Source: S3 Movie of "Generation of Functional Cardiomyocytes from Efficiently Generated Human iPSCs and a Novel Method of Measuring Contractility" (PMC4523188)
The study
The authors reprogram adult human skin fibroblasts and umbilical vein endothelial cells to induced pluripotent stem cells (iPSCs) with plasmid DNA plus mRNAs, and differentiate these into cardiomyocyte cultures with a GSK inhibitor followed by a Wnt inhibitor. They test a label-free way of measuring contractility from video, by frame-to-frame image cross-correlation (particle image velocimetry).

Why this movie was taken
It is one of three recordings (days 8, 9 and 10) of the same culture area; this is day 9. The text indicates that the iPSCs came from skin fibroblasts, but the days it gives for the movies differ from the captions. Single panel, unlabelled transmitted light (phase contrast or bright field, 5x or 10x objective; which is not stated for this file), greyscale, no fluorescent marker. The paper describes the area as initially containing three aggregates; they are not marked in the frames. Methods give 10 frames per second and recordings of about 30 s; the file appears to contain duplicated frames. No clock or scale bar is visible.

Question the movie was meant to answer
Is there any tissue movement in this day 9 culture, and if so where, with what timing, and how do different regions compare?

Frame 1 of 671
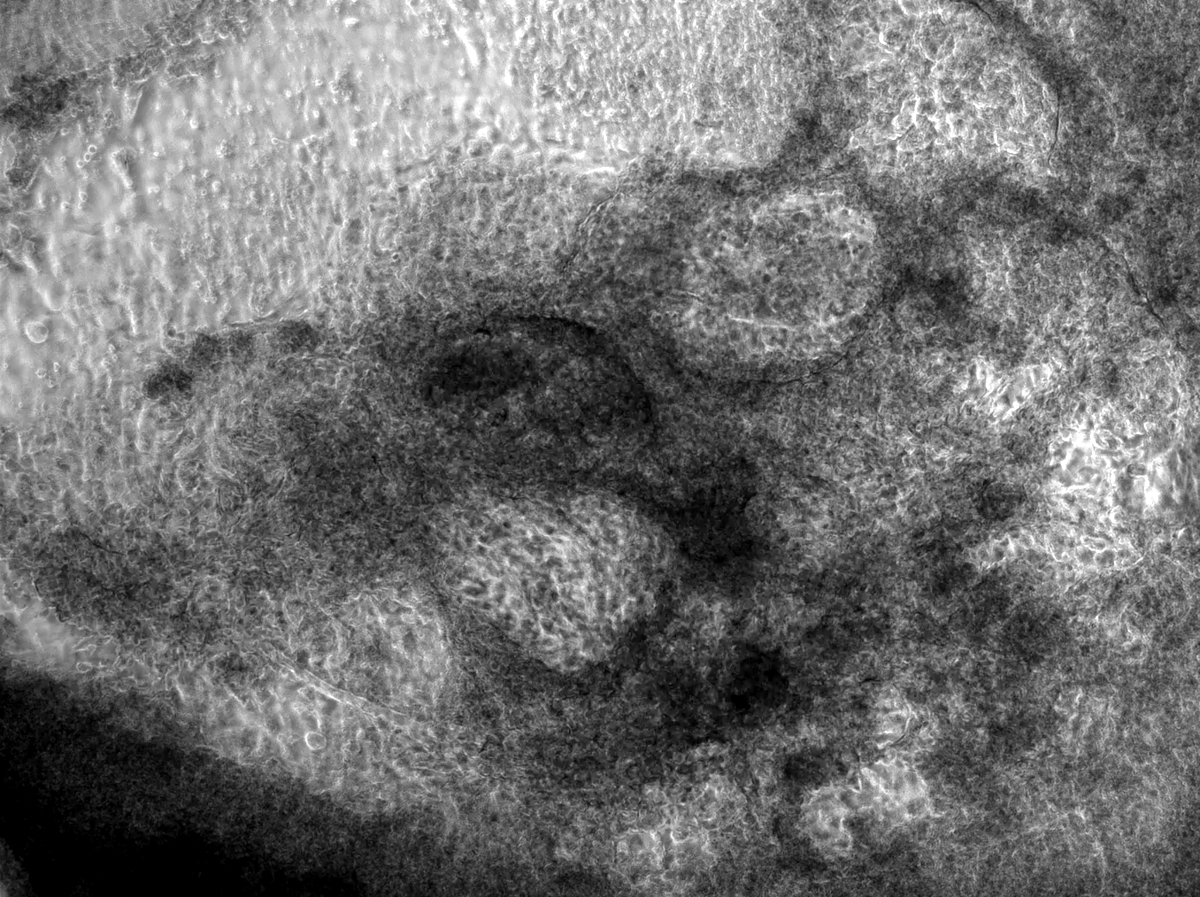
This culture is a human iPSC sheet at day 9 of directed cardiac differentiation, probably a mixture of young cardiomyocytes, their progenitors and non-cardiac cells. From other work, GSK inhibition stabilises β-catenin and pushes pluripotent cells into mesoderm; blocking Wnt afterwards lets that mesoderm become cardiac. Immature cardiomyocytes typically depolarise spontaneously, and calcium entering the cell and released from its stores lets myosin pull on actin in the sarcomeres. Gap junctions pass the depolarisation to neighbours, so coupled cells contract together, while poorly coupled patches can keep their own rhythm. Passive cells attached to a beating patch are dragged along, so movement alone does not identify a myocyte.

The tissue is now confluent but very uneven. Cells have piled into dense, light-blocking ridges and clumps through the centre, and these surround rounded, thinner islands where a cobbled cellular texture shows; a more translucent sheet lies to the upper left. Curved edges beside the dense masses suggest folding or contraction of the sheet, though overgrowth could produce the same relief. Thickness makes this contrast, so darkness does not mark cardiac fate.

One still cannot show beating. The recording will test whether any region shortens and relaxes rhythmically, and whether regions do so together.

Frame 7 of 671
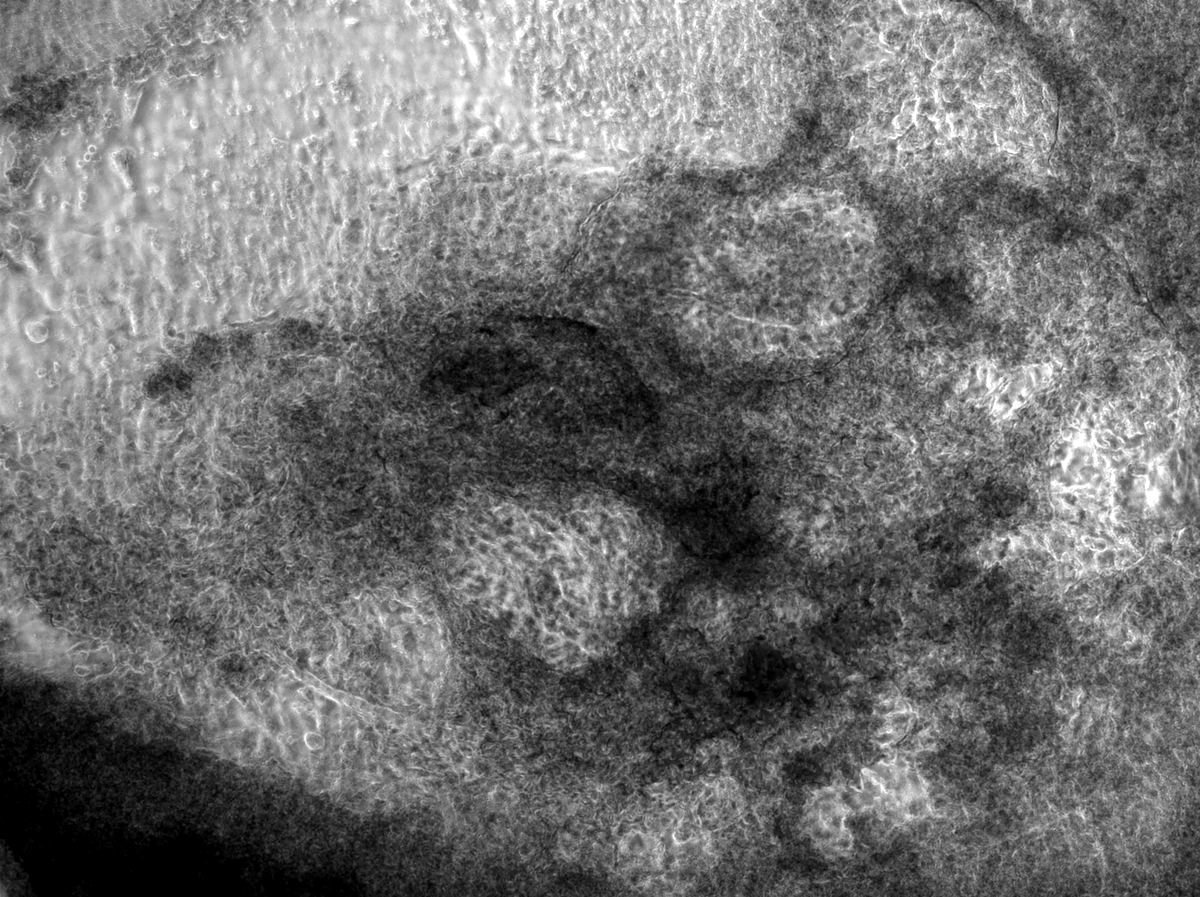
The cardiac tissue is moving by itself, and this stroke is probably the release of a beat already under way when recording began. Cells on the flank beyond the lower island start bunched into a dark patch and spread out within about four frames, as does a second patch near the culture's outer edge, while the upper island's rim softens. Allowing for duplicated frames, that is probably about 0.2 s, far too fast for crawling or growth.

Spreading of bunched cells fits falling cytosolic calcium, cross-bridge detachment and elastic recoil. The two clumps beside the lower island and the island itself shift up toward the ridge and across toward the band of tissue beside the bright, open-textured patch. That band shifts a little but its cells stay mostly gathered, so the regions do not let go together. The sheet to the upper left stays still, so this is not a shift of the whole dish or focus.

Which cells generate force cannot be told yet. With no return stroke seen, the opposite phase is not excluded, and repetition must show that the movement is rhythmic.

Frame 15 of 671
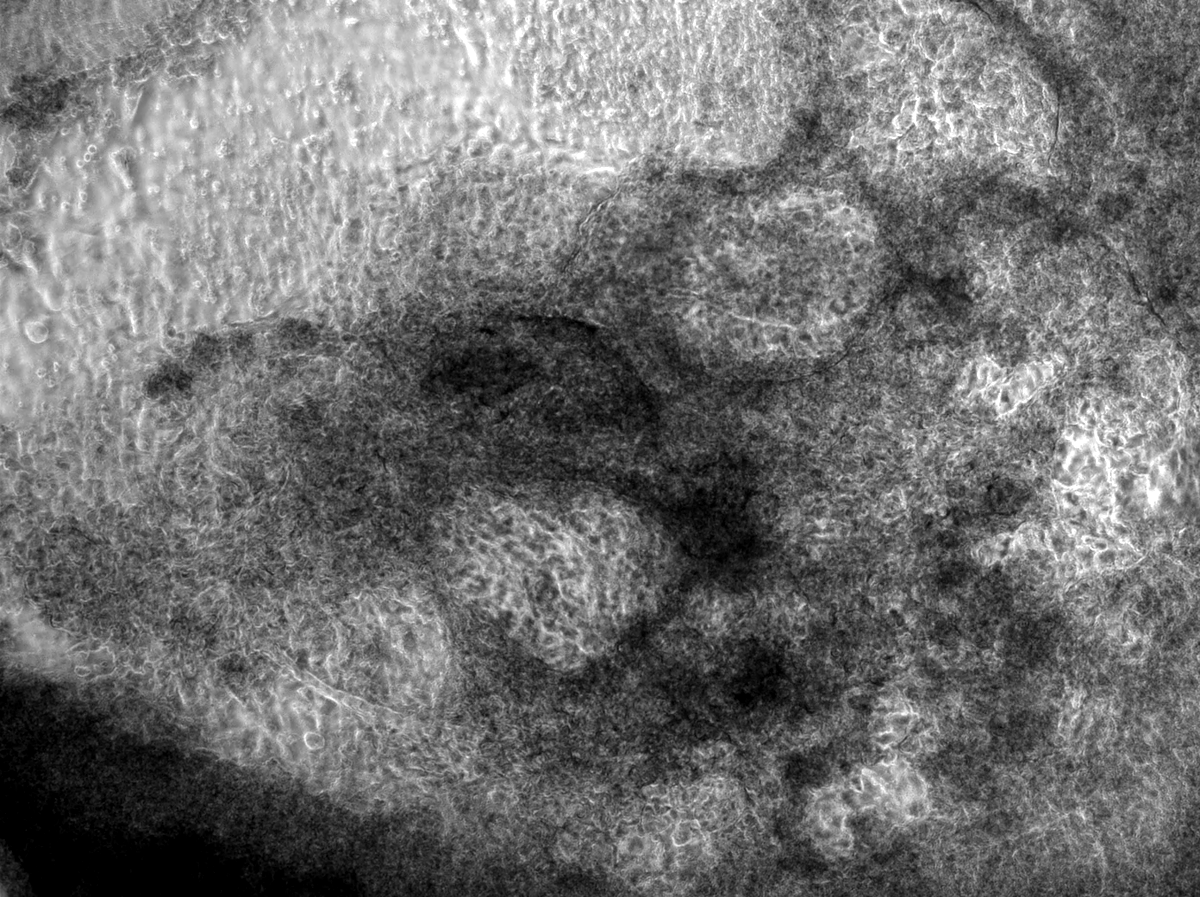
The band between the dense clump and the bright, open-textured patch is now letting go, after the flank beyond the lower island has already spread. Compact dark patches in the band loosen and fade as its bunched cells move back up and outward, and the open patch shifts outward with them. The flank, the upper island and the outer patch hardly change, and the sheet to the upper left stays still.

The lower clump shows which side holds tension. Once the flank has let go, it and, less strongly, the dense clump stand displaced toward the band until about frame 9; they slip back toward the lower island over the next six frames as the band loosens. A region that pulls its neighbours toward itself is probably still contracted rather than merely recoiling slowly, so the band's myocytes may hold calcium and attached cross-bridges longer than the flank's. Passive, uneven stiffness could contribute.

This order makes release the likeliest reading of the whole movement so far. One cycle cannot yet establish rhythm or synchrony.

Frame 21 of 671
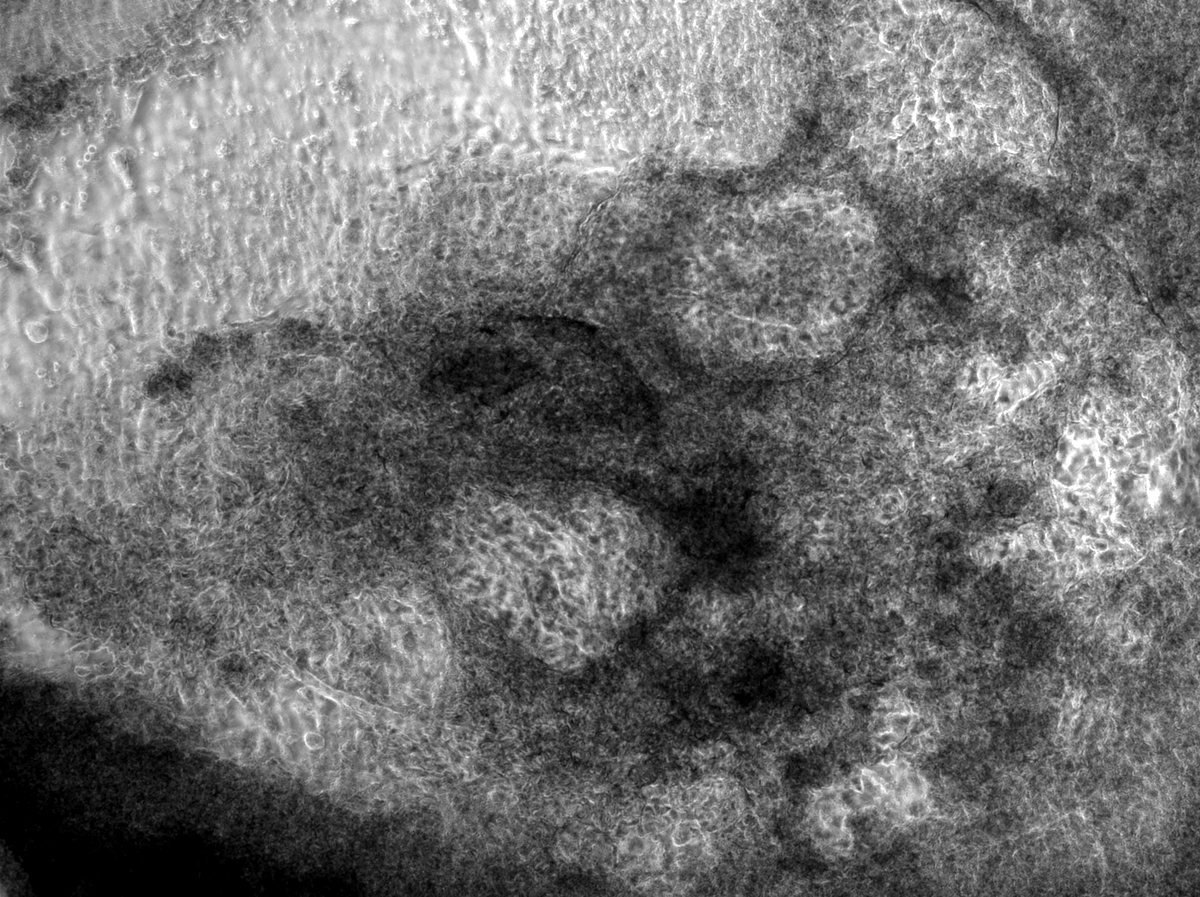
The tissue has mostly come to rest, and the remaining movement is confined to the band between the dense clump and the bright, open-textured patch. There, a dark patch beside the open tissue becomes broader and more distinct, the cells just above it look more streaked, and a small ring-like structure nearer the clump sharpens. Nearly all of this happens at the very start of the interval; the band then holds still. The lower island and the clump beside it scarcely move, nor does the sheet to the upper left.

This is probably the tail of relaxation, with stretched cells and matrix settling elastically as the last cross-bridges detach. A small, later contraction of local myocytes is also possible, because the dark patch partly reverses its earlier loosening. Either way, this band's timing differs from the island's, which fits uneven stiffness or delayed activation. The quiet that follows fits a pause between beats, but another stroke is needed to show rhythm.

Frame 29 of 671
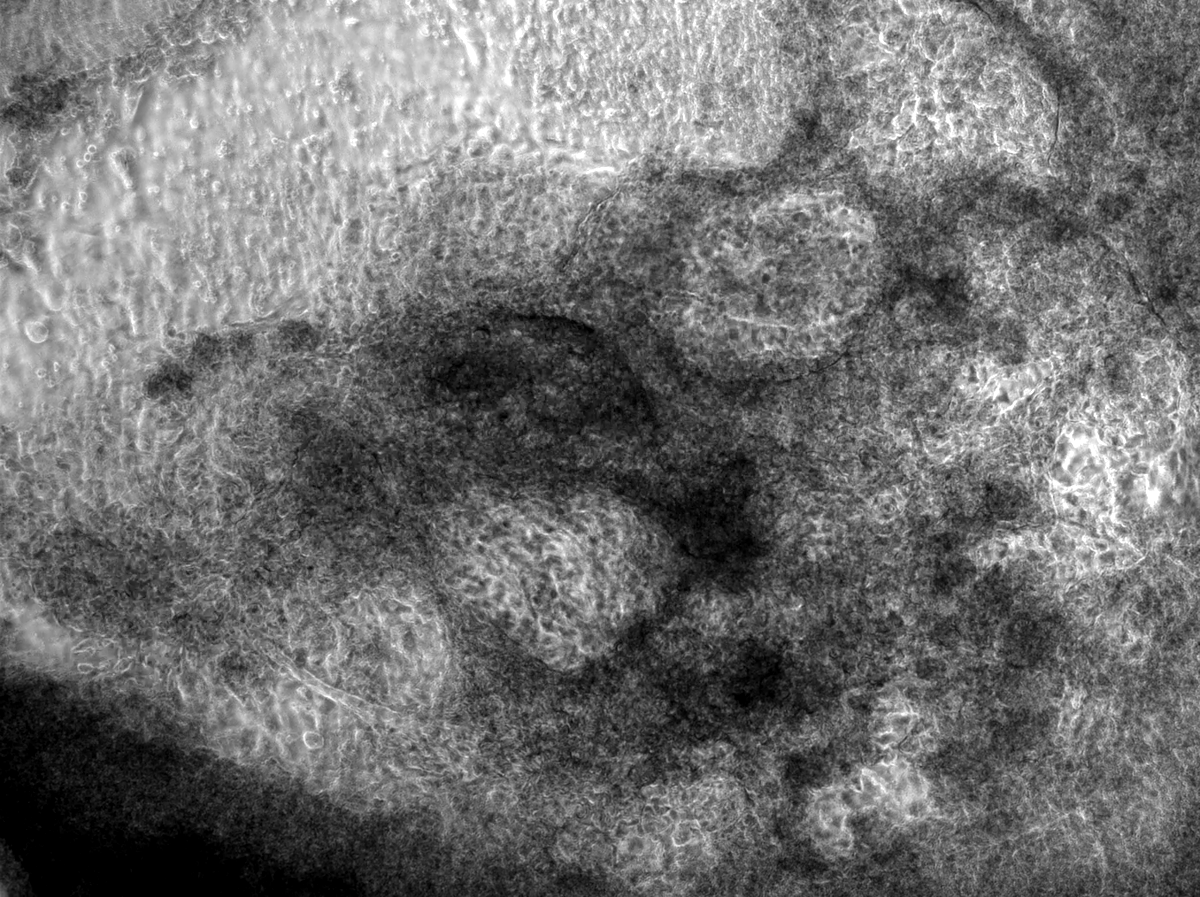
After a short rest, the flank beyond the lower island starts a new contraction within two frames, probably about 0.1 s. Its diffuse cells gather into a compact dark patch, cells near the culture's outer edge slide inward and darken a second patch, and a fibrous bundle between them appears to be pulled straighter. The ridge and the upper island shift toward the flank, and the island's centre darkens while its rim stands out. Convergence from both ends fits myocytes shortening as calcium rises, although passive folding beside a contracting region could look the same.

The lower clump, the lower part of the band and the open patch stay almost at rest; only the dense clump and the band's upper part are drawn slightly the same way, probably passively. A strip from the outer edge through the ridge to the upper island therefore contracts as one unit, while excitation has either not reached the band or has not yet made it shorten.

The lower island's upper margin now drops, opposite to its rise in the first movement, which fits that movement having been release. The translucent sheet hardly moves.

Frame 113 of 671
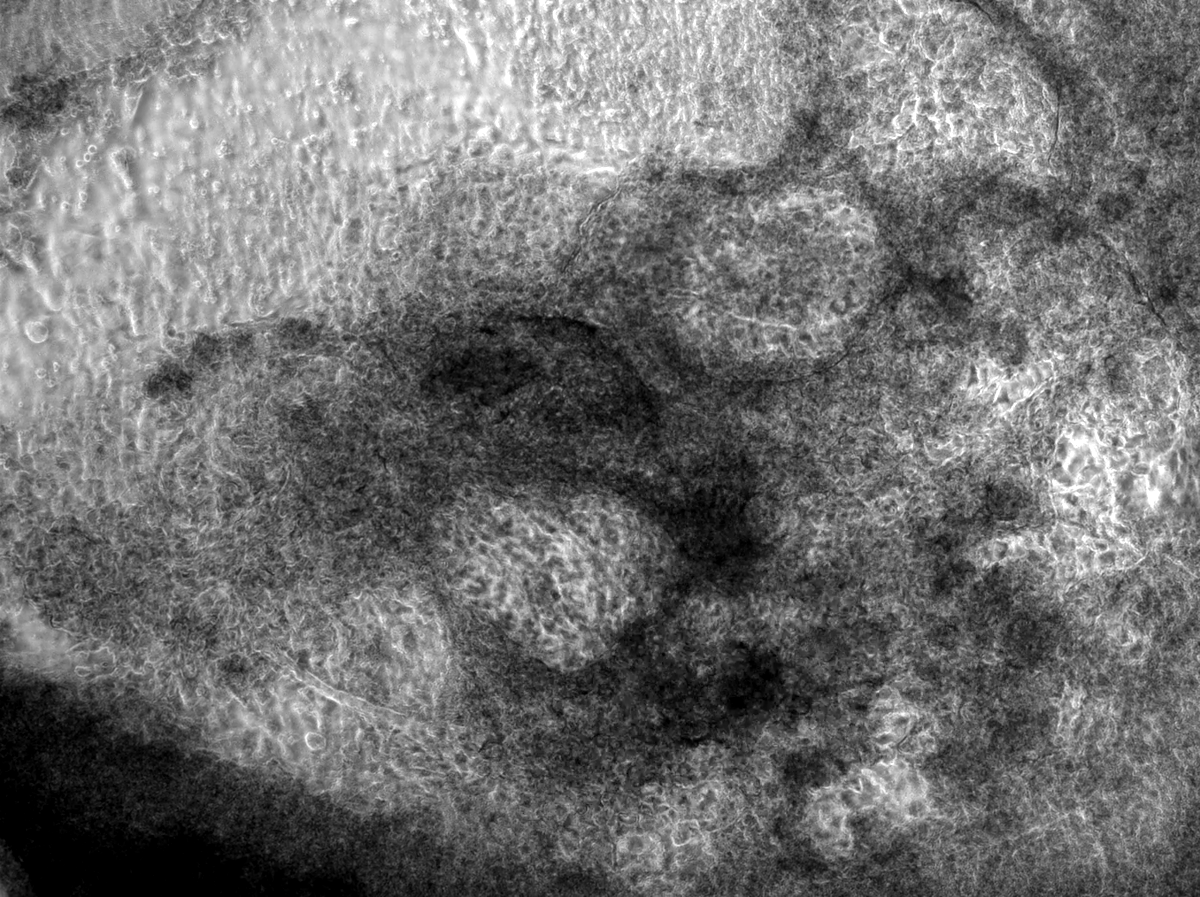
The culture is beating rhythmically, as expected if cardiomyocytes depolarise spontaneously and cycle calcium without outside pacing. After the flank's contraction at frame 29, the lower clump and the band shorten only at frames 33 to 35, probably 0.2 s later, while the flank is starting to let go. Three more beats follow near frames 59, 85 and 113, spaced 26 to 28 frames apart, or about 1.2 to 1.3 s if the file spans 30 s. The flank stays contracted for about seven frames in each completed beat and the band for about seventeen, so diastole is short in the band.

The order within a beat changes. At frame 85 the lower clump is fully displaced when the flank is only half gathered. In the current frame the lower clump is already pulled toward the lower island, and the dense clump and the island's lower margin are moving, while the flank, the outer patch and the upper island still rest. The start site may therefore lie on either side of the lower island; a local pacemaking myocyte on each side could explain this, though movement alone does not show where depolarisation begins. The translucent sheet remains nearly still.

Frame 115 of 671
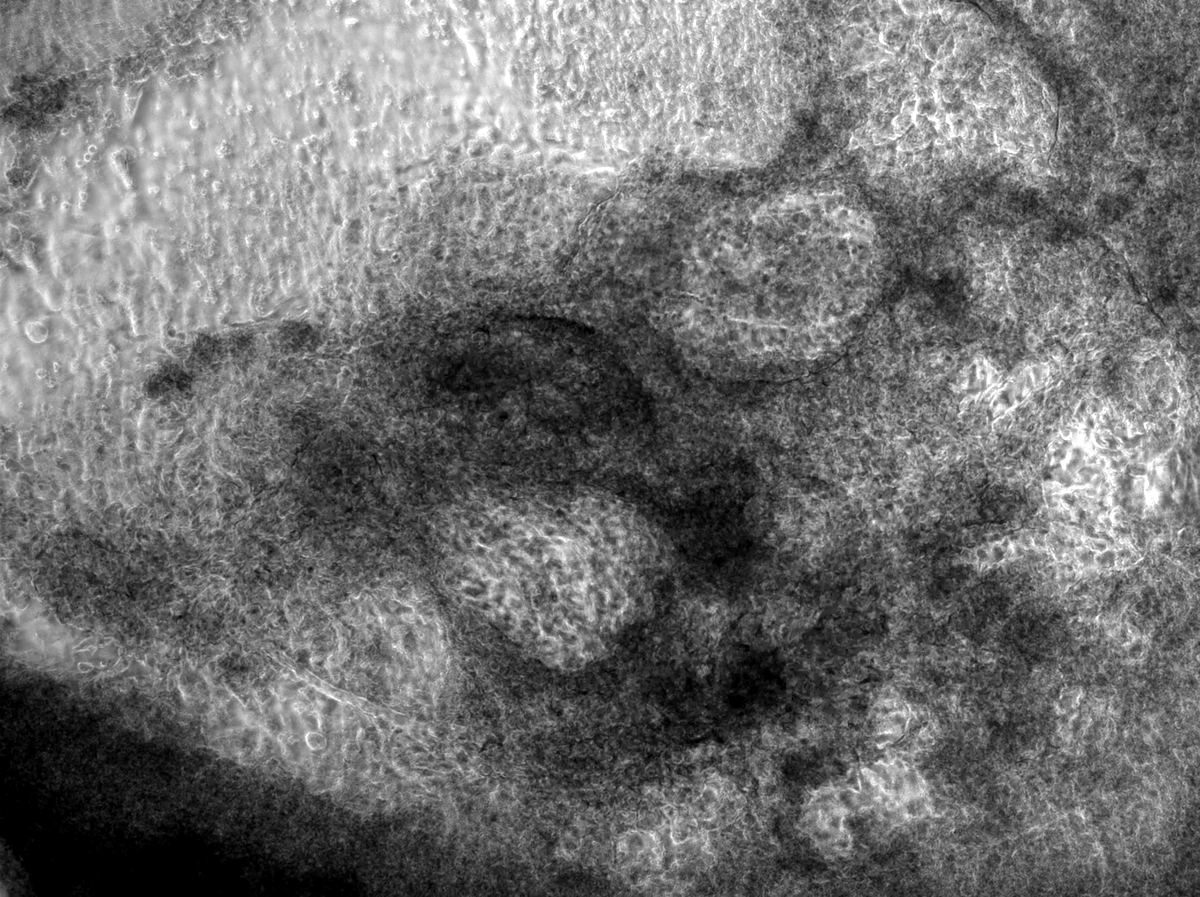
The contraction that began around the lower clump now involves the whole active area. The lower clump is already near its full displacement, and within two frames, probably about 0.1 s, cells on the flank gather into a dark patch, the outer patch darkens, the upper island shifts toward the flank with a sharper rim, and the bright, open-textured patch and the smaller open areas are pulled toward the dense clump. Both islands and both clumps shift downward together as the tissue converges. This fits myosin-driven shortening after excitation spreads from the lower clump's side, with softer neighbours dragged along.

Conduction in other human iPSC cardiomyocyte sheets is about 20 cm/s (PMC6610482), which would cross a millimetre in about 5 ms. No scale is given here, but the clump had shortened almost fully before the flank moved, so a lag of some tens of milliseconds is likely. Slow conduction through uneven, partly non-cardiac tissue, or slow mechanical transmission, could cause it. The translucent sheet stays still.

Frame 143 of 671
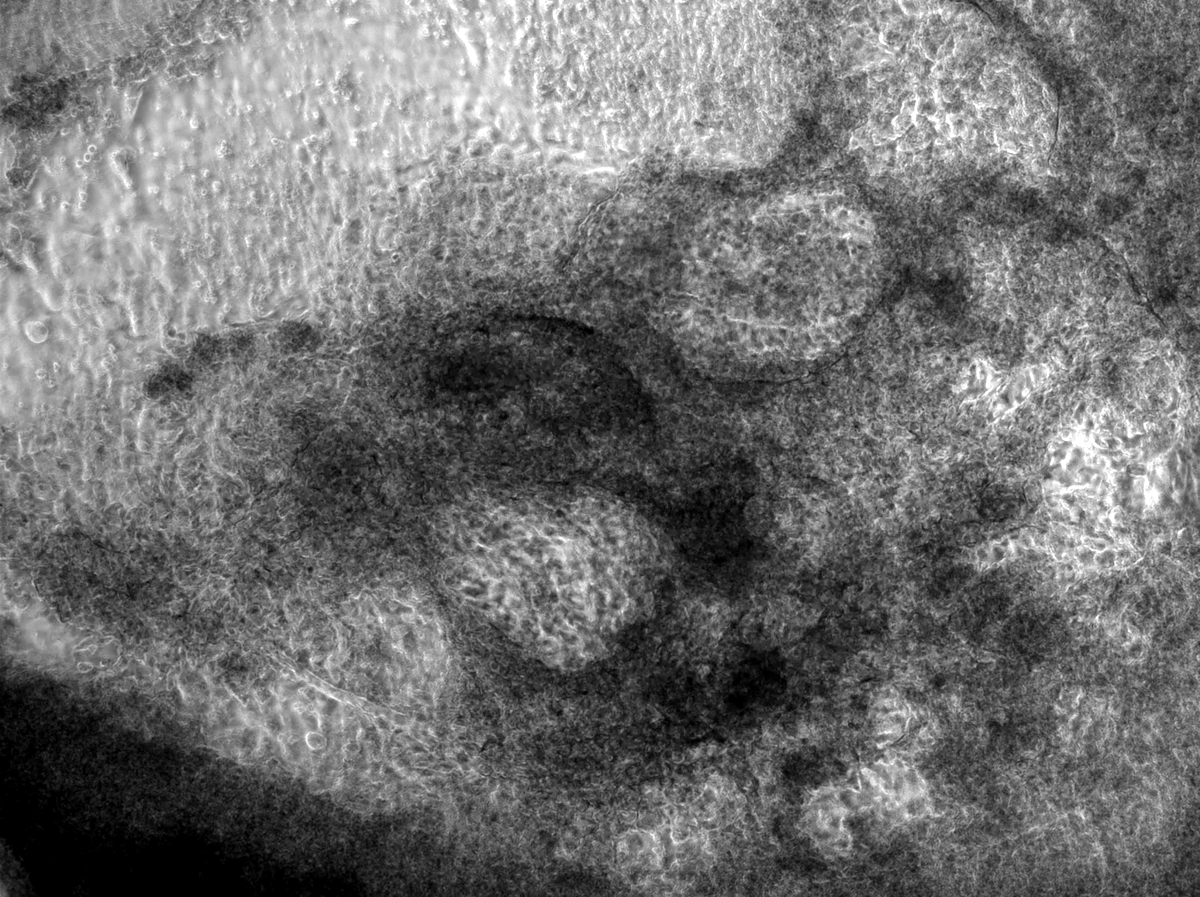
The cardiac tissue completes another full beat: it releases the last contraction, rests briefly, then contracts again. The flank lets go first, half released by about frame 121 and diffuse by 125. The band holds until about 127 and is half released only near 131, probably 0.4 to 0.5 s after the flank, when the open patches move back outward. In a young cardiomyocyte release would be calcium pumped back into stores and extruded, with cross-bridges detaching; the band's myocytes may do this later or more slowly. Near stillness, probably diastole, lasts only from about 135 to 139.

The new beat starts on the lower clump's side, as the last one did. At frame 141 the lower clump is fully displaced and the dense clump and lower island nearly so, while the flank is about a third of the way and the open patch has barely moved. By the current frame every region is contracted, 28 frames after the matching state and probably 1.25 s. A pacemaking site near the lower clump is a reasonable guess. The translucent sheet stays still.

